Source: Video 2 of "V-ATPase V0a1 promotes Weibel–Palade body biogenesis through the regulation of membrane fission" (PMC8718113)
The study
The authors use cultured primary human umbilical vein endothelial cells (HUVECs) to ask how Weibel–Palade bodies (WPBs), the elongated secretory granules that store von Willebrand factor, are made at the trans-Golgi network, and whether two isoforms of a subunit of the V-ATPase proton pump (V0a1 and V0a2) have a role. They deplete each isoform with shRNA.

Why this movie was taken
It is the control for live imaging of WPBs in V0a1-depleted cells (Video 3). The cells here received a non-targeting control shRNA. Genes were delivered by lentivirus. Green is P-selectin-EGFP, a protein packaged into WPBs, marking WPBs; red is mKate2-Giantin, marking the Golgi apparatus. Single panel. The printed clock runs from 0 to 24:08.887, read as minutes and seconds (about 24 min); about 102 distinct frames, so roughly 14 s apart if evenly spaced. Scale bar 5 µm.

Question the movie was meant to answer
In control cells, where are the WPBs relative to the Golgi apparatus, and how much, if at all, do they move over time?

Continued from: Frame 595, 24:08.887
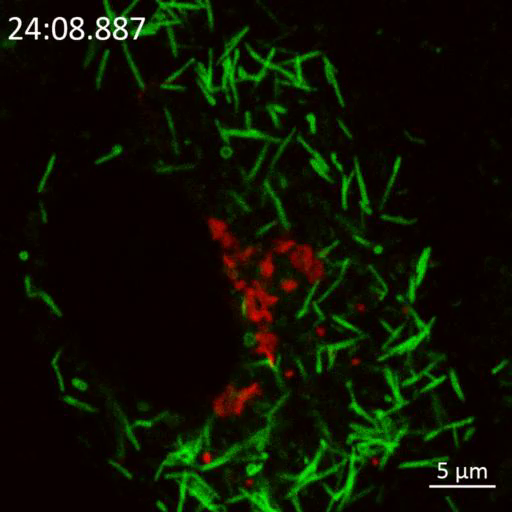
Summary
In endothelial cells, VWF packing at the trans-Golgi network is known to give Weibel–Palade bodies (WPBs) their rod shape; mature granules then disperse and await secretion. This unstimulated control cell already held many P-selectin-positive rods, mostly 1–3 µm long, well beyond its Giantin-marked Golgi at 0:00, and it kept that arrangement to 24:08. The granules pivoted, folded and exchanged contacts. Some pairs stayed joined through a turn (by 3:10), while others swapped partners (12:11–13:10). The Golgi meanwhile opened and closed rings, joined fragments, separated again and sent out a brief tubule (9:15).

Comparing widely spaced frames qualifies the stationary wording. The Golgi shifted about 4.4 µm overall, and the outer granule fields moved roughly 3–4 µm the same way, so most of that motion is shared by the whole view. "Small territories" is therefore a description relative to neighbours. The granules' apparent loss at 17:33 and 20:00 came from focal shifts, since they returned within about 15–30 s. I saw no definite budding, departure from the Golgi or exocytosis.

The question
Most WPBs lie outside the Golgi, spread micrometres through the cytoplasm and around the nucleus. In well-focused frames the median distance of P-selectin signal from the Golgi stays at about 6–7 µm, and only about 15% lies within 2 µm, for one optical plane of one cell. In the V0a1-depleted cell of Video 3, about three quarters lies within 2 µm, so the position contrast is strong, though it rests on one cell each. The movie answers the motion question only partly. WPBs move, but mainly by pivoting and short displacements of about 1–2 µm between neighbours, with rare larger steps (probably about 2.8 µm within 15 s at 3:10–3:24) and no wholesale transport toward or away from the Golgi. Shared drift, focal changes (17:33, 20:00) and intervals of roughly 14.6 s hide fast runs and prevent reliable tracking, and do not allow a firm comparison of speeds with Video 3.

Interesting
WPBs form hinges and hubs, some lasting minutes and others swapping partners. They may share local tethers or microtubule tracks: in HUVECs, actin binding through MyRIP restrains WPBs, and their long-range runs need microtubules (PMC4760305). I am fairly confident of the repeated contacts, not their cause. Faster volumetric imaging with microtubule and actin labels, plus gentle nocodazole or latrunculin treatment, would test this.

A few P-selectin structures stay with the Golgi. A slender rod kept its tip on the lower Golgi when in focus from about 5:07 to 8:17, even as that part separated from the ribbon. Rings about 1 µm wide also persist, including one beside the Golgi with an adjoining rod (18:02–20:00, both seen again by 22:55). The rods could be forming or held granules and the rings endosomes or rounded granules; my confidence in a lasting association is moderate. VWF, Rab27a and endosomal markers with correlative electron microscopy could identify them, and pulse-labelled cargo could show whether the rods are newly made.

The Golgi moves farther than the peripheral granules on its cytoplasmic side (about 4.4 against 3.1 µm in the lower field), suggesting regional differences in anchorage. I am moderately sure of the difference, but stage drift or changes in cell shape may contribute. Fixed fiducials, a nuclear label and three-dimensional tracking would separate these, and disrupting nucleus–cytoskeleton links would test the mechanism.

